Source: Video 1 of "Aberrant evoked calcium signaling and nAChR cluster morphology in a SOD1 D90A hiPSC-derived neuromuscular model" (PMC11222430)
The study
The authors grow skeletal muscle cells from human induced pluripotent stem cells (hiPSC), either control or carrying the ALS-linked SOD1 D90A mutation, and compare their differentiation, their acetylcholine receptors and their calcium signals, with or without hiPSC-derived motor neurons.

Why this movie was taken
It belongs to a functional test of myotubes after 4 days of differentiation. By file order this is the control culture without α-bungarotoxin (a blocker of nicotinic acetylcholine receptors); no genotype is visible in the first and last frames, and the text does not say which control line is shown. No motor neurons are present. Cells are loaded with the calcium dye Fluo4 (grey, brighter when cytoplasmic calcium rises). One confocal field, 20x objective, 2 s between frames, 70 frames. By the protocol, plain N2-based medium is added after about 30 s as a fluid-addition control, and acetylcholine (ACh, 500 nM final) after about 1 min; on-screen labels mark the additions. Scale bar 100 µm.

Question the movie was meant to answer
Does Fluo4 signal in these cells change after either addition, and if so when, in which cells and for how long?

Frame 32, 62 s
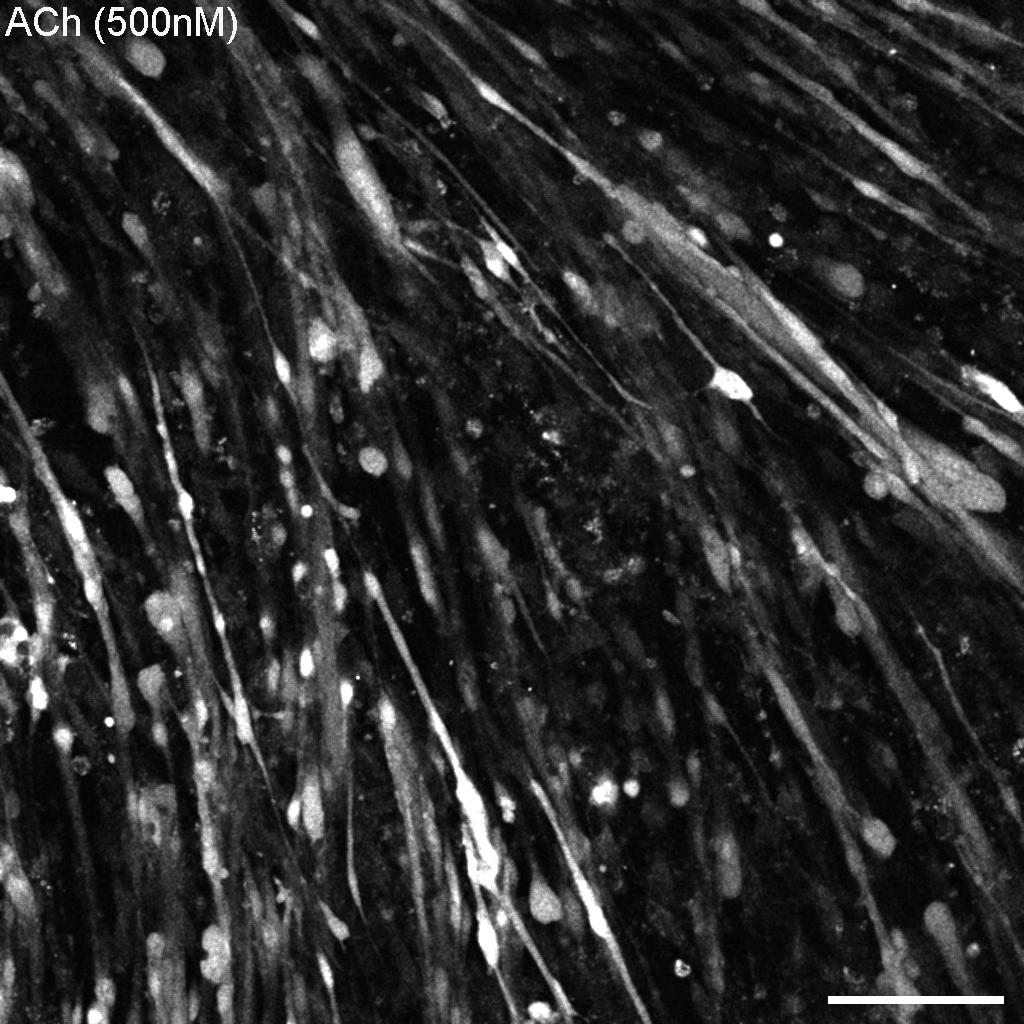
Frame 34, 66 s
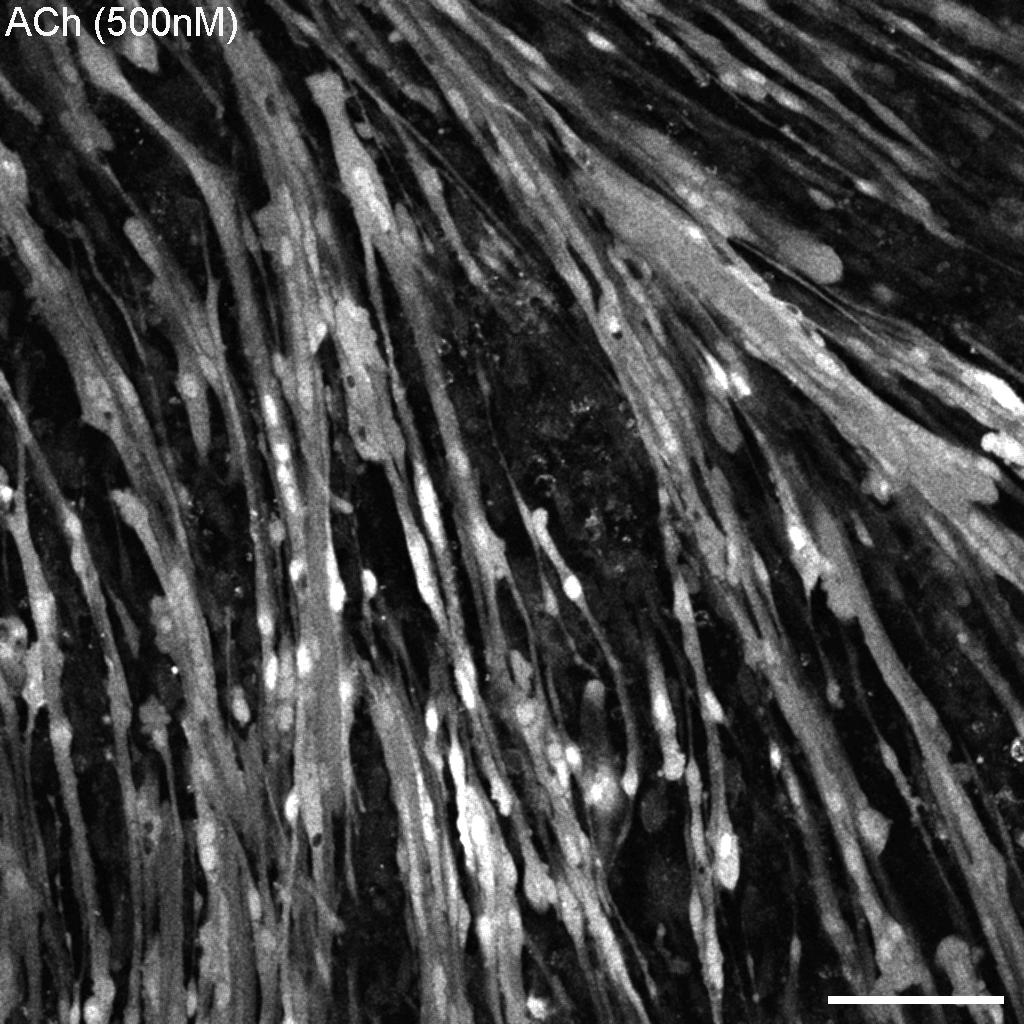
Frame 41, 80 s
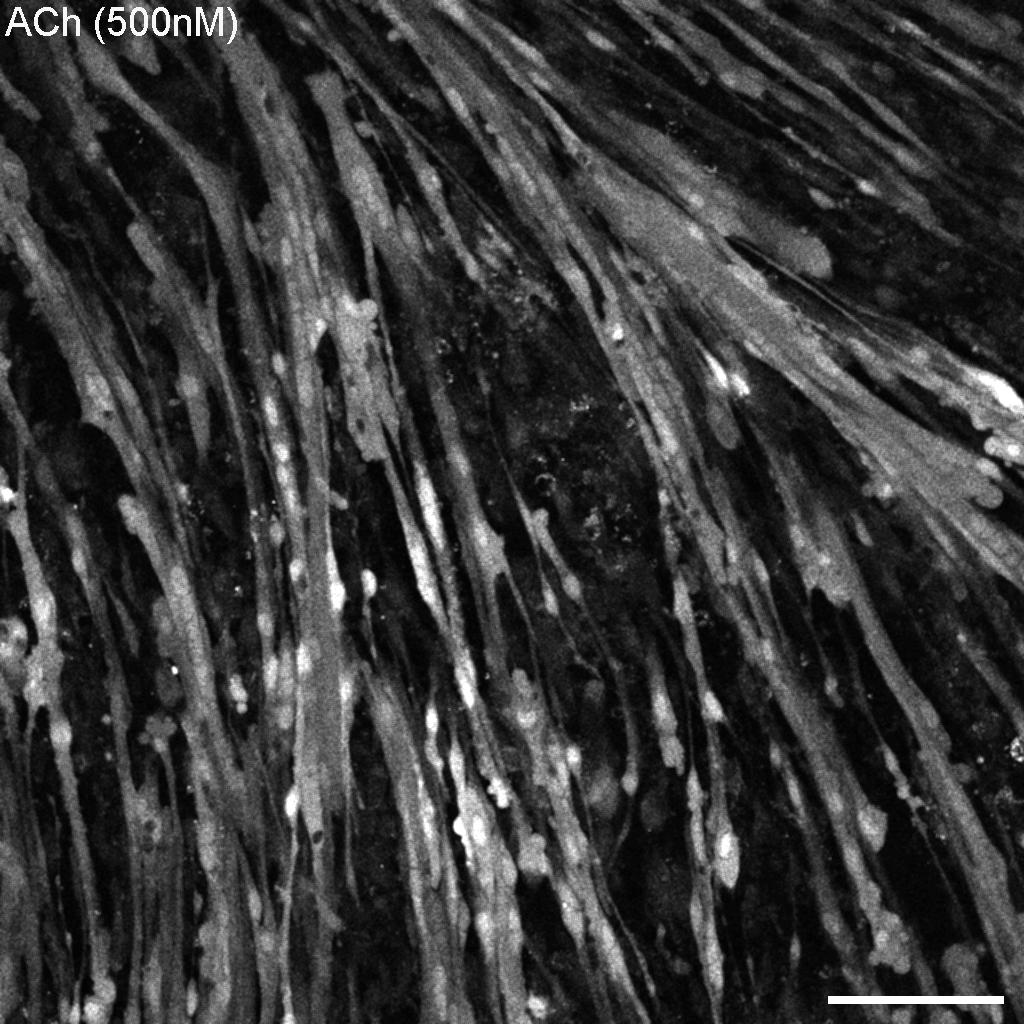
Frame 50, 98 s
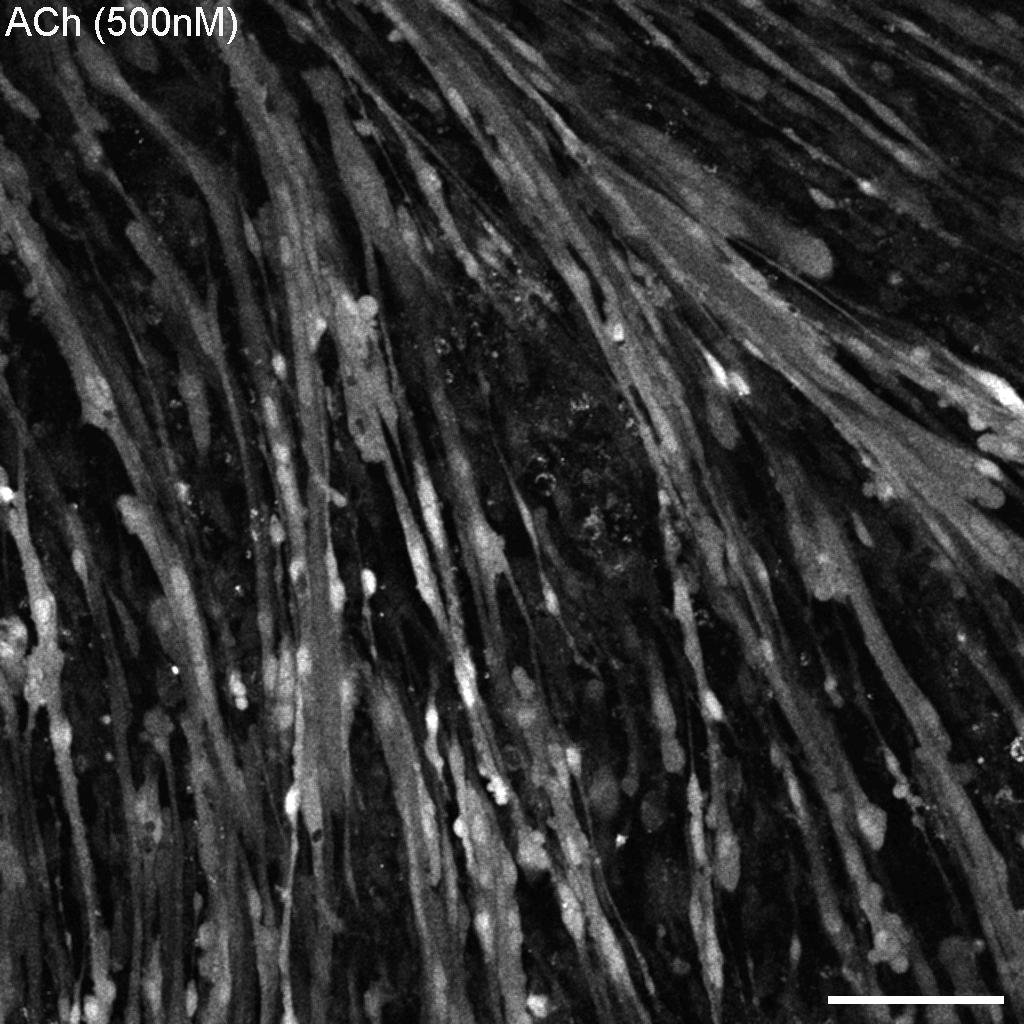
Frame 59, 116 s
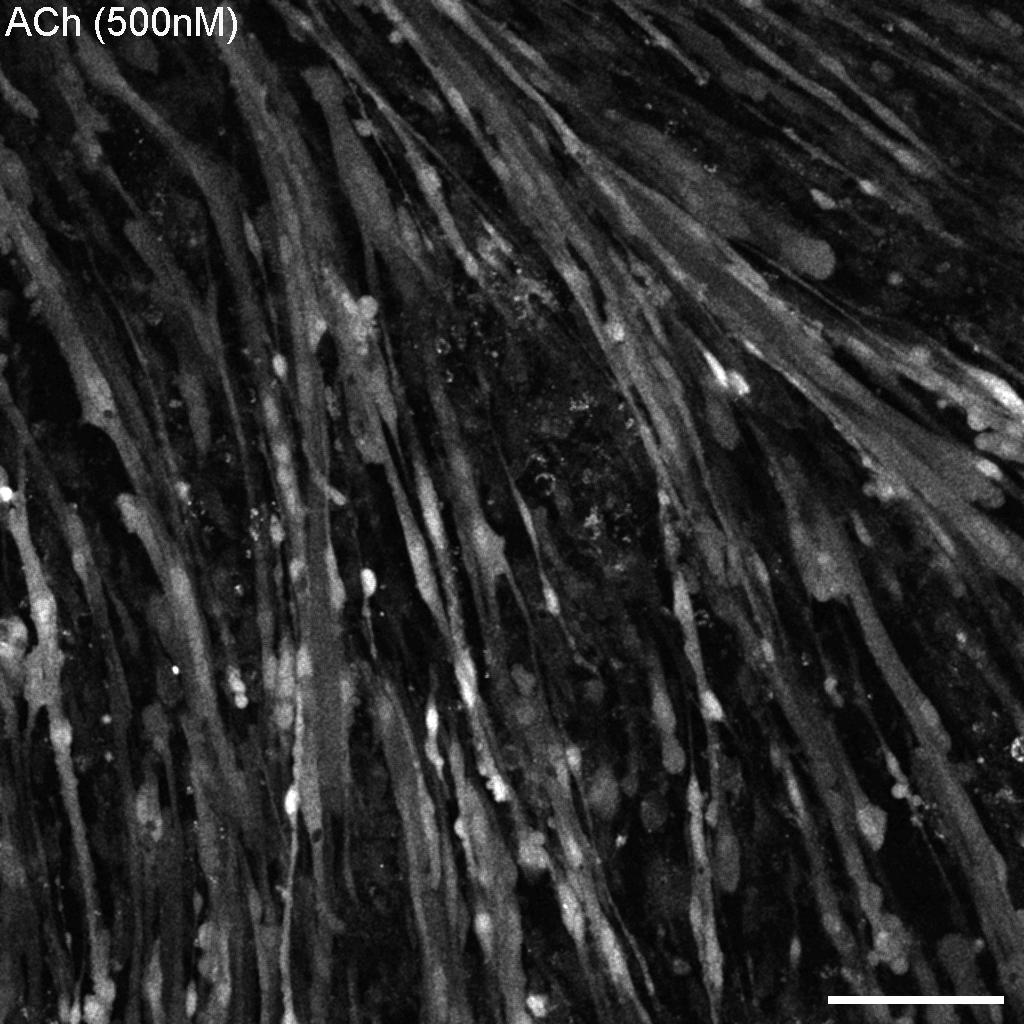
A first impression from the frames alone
A compact bright remnant appears about where the tail of a fading slender cell ran. Seen: the slender cell with two swellings and a curved thin tail is bright at 66-70 s, fades steadily and is almost lost by about 88 s. A small, sharp, triangular bright body is absent at 86 s, present at 90 s at about the place the tail had occupied, stays in place and weakens only slowly through about 118 s. The notes read the fading as calcium clearance. Inference: the cell may instead have been losing dye, retracting or severing its process, with the tail collapsing into a calcium-loaded or dye-trapping bead. That would be ACh-associated damage in one thin cell rather than fast recovery. Calcium-driven beading and breakage of thin processes is known in other cells. Alternatives are an unrelated small cell firing, or debris settling there.

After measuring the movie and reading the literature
A late local calcium flash, not breakage
In one slender cell, a small spot on the thin tail brightened a second time about 25 s after acetylcholine while the tail around it returned to near its resting brightness, which fits a local calcium signal better than a broken-off remnant.

The first reader saw a slender cell light up after acetylcholine, fade, and leave a bright bead where its tail had been, and proposed that the process had broken or collapsed. The bead is real, one in one cell; the breakage is not supported. What cannot be tested comes first: without a membrane, volume or viability dye, neither calcium versus dye amount, nor ownership of the bead, nor injury can be settled.

Seen: a triangular body about 5 µm across on the tail's midline begins at 86 s, is nearly full at 88 s, peaks around 92 s and persists to 138 s. The image does not shift or refocus then. Position and half-maximum area stay nearly constant while it dims.

Three measurements argue against collapse. The cell is not lost: 0 of 5 measured regions outside the bead ends clearly below its level before stimulation, and averaged images show the tail joining swelling to bead both before and after. It seemed to vanish because it is very dim at rest. Summed tail signal rises about 70% in one frame instead of being conserved, while segments above and below show no step. The kymograph has no retracting front. The baseline matters, because the focal plane at 50-64 s differs from the rest.

The better reading, at about 52%, is a second, local rise in a pre-existing swelling. The spot was bright with the cell at 66 s, held a plateau, then rose threefold; a knob lies near it at rest. The cell's lower swelling flashed locally twice, once before any addition.

Several results weigh against a simple transient. The bead never flashed in 23 rest frames, decays about four times more slowly than the tail (48+-15 versus 12+-1.3 s) and ends at 4.8 times rest. Its peak is a few pixels from the resting knob, and rest and late tail images correlate only moderately (0.68). A small neighbour touching the tail (25%) or focal overload on an intact process (17%) therefore remain open.

No equivalent was found in Videos 2-4 (0 of 3). The paper shows averages only; the picture of Supplementary Fig. 1 could not be opened. Acetylcholine-evoked Fluo-4 signals and spontaneous activity in stem-cell myotubes are known, as are similar signals in primary human myotubes; calcium-rich axonal spheroids end in rupture and fragmentation, unlike this case. What is left is one unrepeated local event of low interest.

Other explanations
1. Separate small cell or end-foot touching the tail (about 25%). For: sharp triangular outline, its own time course and slower decay, no spread along the tail. Against: centred on the tail path, tail visible on both sides. Cannot be separated without a membrane label.
2. Focal calcium overload or damage bead on an intact process (about 17%). For: large, slow, incomplete recovery (tau 48 s, 4.8 times rest). Against: no growth of half-maximum area, no loss of tail or body. Untested: viability.
3. Tail collapse, severing or dye trapping, the first reader's idea (about 2%). Against: summed tail strip including the bead rises 13,050 to 22,024 from f44 to f45, while segments above (2429 to 2260) and below (2073 to 2352) show no step; tail remains near rest. For: r of only 0.68 between rest and late tail images, so a small shape change is not excluded.
4. Debris settling (about 3%). Against: f44 already shows elongated brightening in place (12.4 x 7.3 px) and it does not drift.
5. Focus, drift or encoding artefact (<1%): a check.

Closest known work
PMC4672046 (passages opened), nearest: Fluo-4 in human pluripotent-cell-derived myotubes; 100 µM ACh raises cytosolic calcium and some myotubes are spontaneously active. Same dye, cell type and stimulus; the passages show myotube traces, not a late event in one process.
PMC13264364 (passages opened): ACh and carbachol calcium transients in human primary myotubes at 2.5 s intervals; same differences.
PMC7508847 (passages opened): calcium-rich axonal spheroids after injury. Resembles a bright bead on a thin process; differs in cell type, in time scale and in ending in rupture and fragmentation.
PMC11222430: same movie, averaged response only.
Left as new: one delayed, slowly clearing local rise on the tail of one slender cell. Seven searches found no description of it, which is weak evidence because they match titles and abstracts only.

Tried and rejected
Kymograph for retraction: no retracting front. Mass balance: not conserved. Drift, focus and jumps at f43-46: none; the check did detect focal-plane differences at f1 and f26-33. Resting-level comparison for dye loss: 0 of 5 regions clearly below rest. Solo flashes of the bead before the event: none in 23 rest frames, while the same test finds the swelling's f14 flash. That z-test also flags upper-body changes of only 0.9-3.1 counts and fails on the late bead trace, because the running median collapses the noise estimate; only the swelling's 31- and 14-count flashes are used. Late-event detector: 15, 0, 19 and 28 compact events in Videos 1-4, of which 9, 0, 2 and 0 sustained. The bead is the strongest of Video 1's 15; of the 5 sustained Video 1 events displayed, the other 4 were edge bulges of large myotubes; 4 were not displayed. Exponential fits in a check for swelling and upper body were implausible and not used.

